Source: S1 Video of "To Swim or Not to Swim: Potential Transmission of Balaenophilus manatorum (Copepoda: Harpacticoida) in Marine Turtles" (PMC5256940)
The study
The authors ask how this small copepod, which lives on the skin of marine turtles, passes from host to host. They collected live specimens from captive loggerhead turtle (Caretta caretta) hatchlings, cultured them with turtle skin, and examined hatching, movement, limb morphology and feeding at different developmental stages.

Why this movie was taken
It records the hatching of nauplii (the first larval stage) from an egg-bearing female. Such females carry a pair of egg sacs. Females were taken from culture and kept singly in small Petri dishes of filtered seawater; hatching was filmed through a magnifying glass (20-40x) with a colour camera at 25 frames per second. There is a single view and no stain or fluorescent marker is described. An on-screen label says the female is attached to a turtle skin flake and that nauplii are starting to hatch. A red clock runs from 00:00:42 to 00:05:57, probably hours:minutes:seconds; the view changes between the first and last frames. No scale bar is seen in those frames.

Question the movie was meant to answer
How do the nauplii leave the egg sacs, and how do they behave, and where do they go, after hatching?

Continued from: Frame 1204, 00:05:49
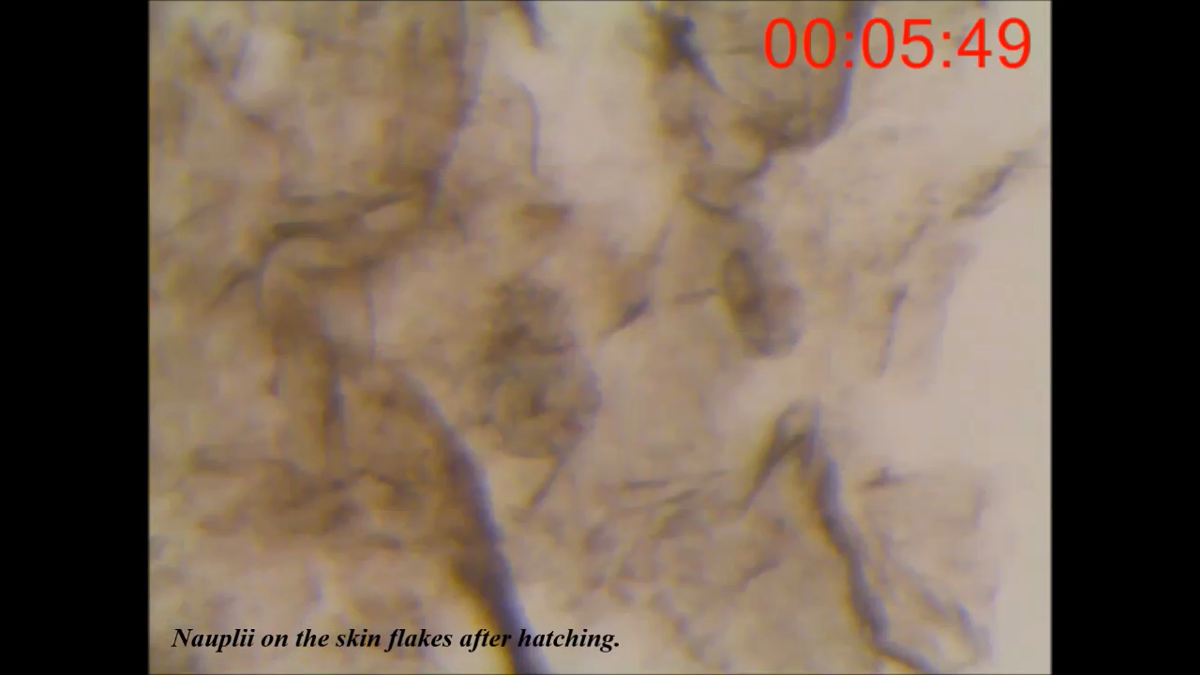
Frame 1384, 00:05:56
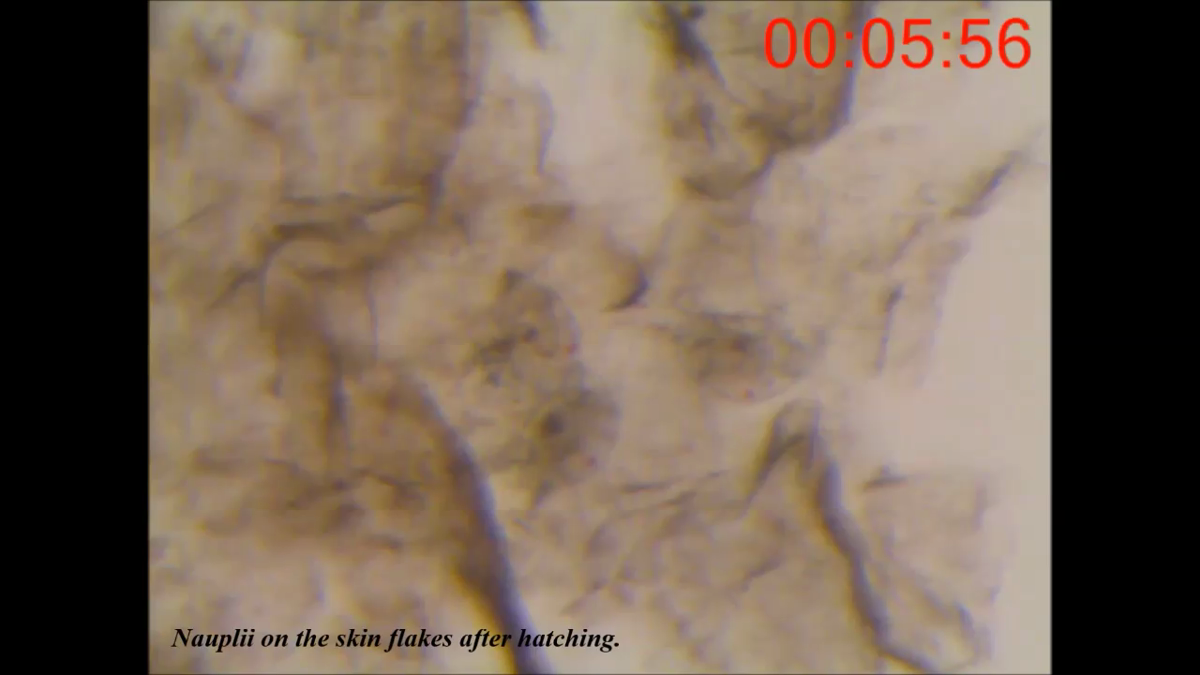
Three nauplii are now moving on the turtle skin itself, the clearest evidence so far that the young crawl after hatching. Within little more than a second, the grainy mass resolves into two rounded, overlapping bodies, the outer one shifting outward and showing a dark central spot, perhaps its gut or mouthparts. They are therefore most likely two larvae lying together.

The small dark-rimmed oval is a third larva rather than a curled fold: in the first half second it turns from a narrow profile to a rounded disc, then moves off the strip's tip, and at the end spreads into a broad, low shape with fine projections that may be limbs. As it turns, a thin strand reaches from it to a nearby crease in the skin, which curls and shifts while the main ridges hold still. The strand may be a limb tugging the skin, or loosened skin that the larva drags; drift cannot explain the movement. All three bodies come to show a similar dark centre and one or two small reddish specks near the rim, as members of one brood stage would.

They stay over the skin, turning and shifting only short distances. That fits crawling and clinging rather than swimming, and would favour transfer by host contact, although this brief view cannot rule out swimming.

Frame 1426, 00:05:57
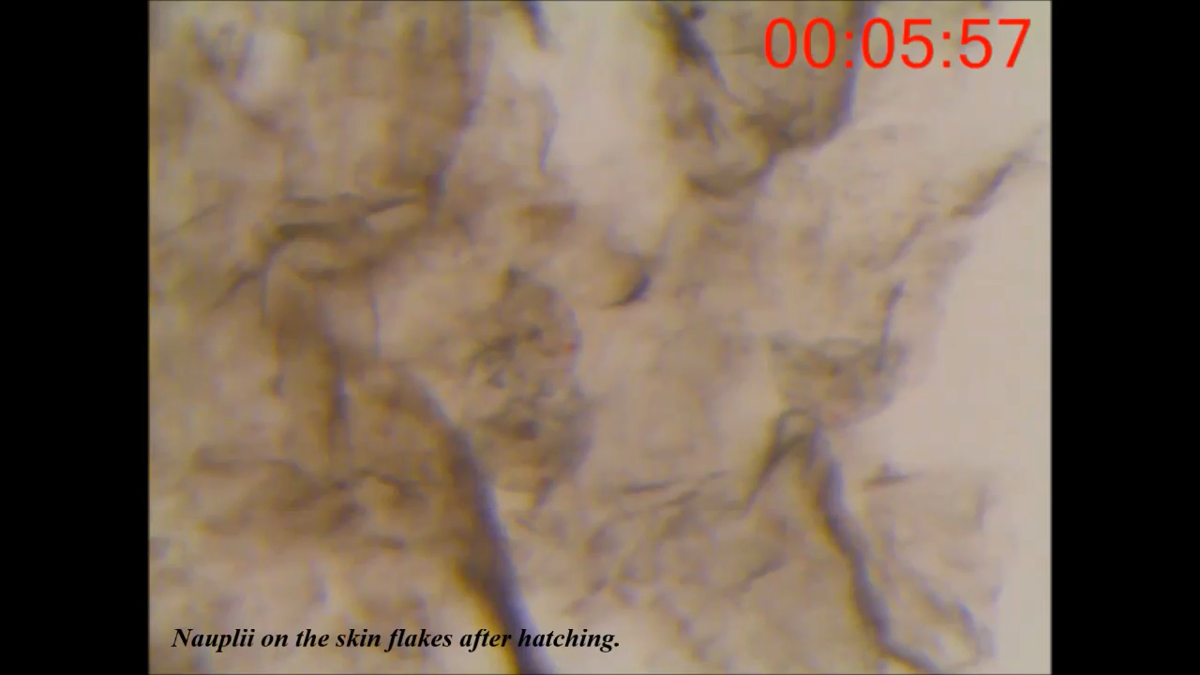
One nauplius now travels across the skin, strengthening the case that hatched young crawl. The broad, low larva moves roughly a body length toward the flake's water-facing margin in about 1.4 seconds, while the ridges around it hold still, so neither drift nor a general current explains this. Its progress is uneven: it turns a straight edge up, tilts down to the tip of the dark strip, pauses there drawn out, then brings its trailing end forward and stops compact against a thin upright fold. Such pivoting and pulling fits limbs gripping an uneven surface, though individual strokes are not resolved. Outside this movie, clasping appendages are reported for all stages of *Balaenophilus* (PMC5457584).

Of the paired larvae, the outer one makes a quick turn about half a second in and tucks back toward its partner, its dark centre shifting with it, while the partner barely moves. Small reddish specks near the rim of both may be pigment or food, and need not be the single naupliar eye.

The traveller stops short of open water. Staying on skin would keep it with food and favour transfer by host contact, but so short a view cannot show that these nauplii never swim.

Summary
A *Balaenophilus manatorum* female clings to shed turtle skin and carries her embryos in paired sacs until the nauplii emerge, so her young begin life beside host tissue. The movie joins several recordings whose clocks reset, so no brood or larva can be followed throughout. The first brood stays intact from 00:00:42 to 00:00:46. In a closer view, one embryo at a sac tip rises abruptly, in about a third of a second around 00:09:11 to 00:09:12, and still juts out at 00:09:16 while its neighbours hold still. In a side-on recording, a dense tapered body swings below the brood from 00:00:13 to 00:00:15; the mother then jerks her hind body in about a tenth of a second without freeing any larva. From 00:00:31 to 00:00:36, one body at a sac's corner twice bends and returns, probably a nauplius working against a loosened covering. After another reset, a small skin flake folds and reopens at 00:00:13 to 00:00:15, as loose skin could in moving water, and from 00:04:32 to 00:04:42 a grainy body or flap moves under a skin fold. From 00:05:49 to 00:05:57, three nauplii turn on the skin, and one crawls about a body length.

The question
The movie answers the question partly. How nauplii leave the sacs remains incomplete: the protruding embryo near 00:09:12 and the bending body near 00:00:36 suggest that larvae emerge one at a time, by their own effort, but no complete exit or torn membrane is seen. Behaviour after hatching is clearer. From 00:05:49 to 00:05:57, nauplii turn, cling and crawl over the skin, and one stops short of open water. None is seen swimming in any view. That favours transfer by host contact at this stage, but the brief views are centred on skin and the route from sac to flake was not filmed, so swimming cannot be excluded. Later stages differ: copepodites IV and V and adults are reported to swim fast in a set direction, which could carry them between nearby hosts (PMC5457584).

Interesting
First, single embryos move while their neighbours stay still (00:09:12, 00:00:36), and the mother's flicks free none. Hatching may be staggered and driven by each larva, perhaps after its membrane swells. Confidence is moderate. Continuous high-magnification filming of whole broods, with and without changed salinity, would time each exit and test for osmotic swelling.

Second, a grainy body or flap withdraws beneath a skin fold (00:04:38 to 00:04:42). Nauplii may shelter or feed between skin layers, which could keep them on a swimming host. Confidence is low, because a torn flap could look the same. Vitally stained larvae could be tracked on layered skin and on smooth inert sheets, in still and flowing water.

Third, two nauplii lie together and the traveller stops at a fold before the water's edge (00:05:56 to 00:05:57). They may respond to contact, edges or each other. Confidence is low from so few animals. Arenas with skin, textured inert material and bare glass, stocked with single or grouped larvae, would separate these cues.

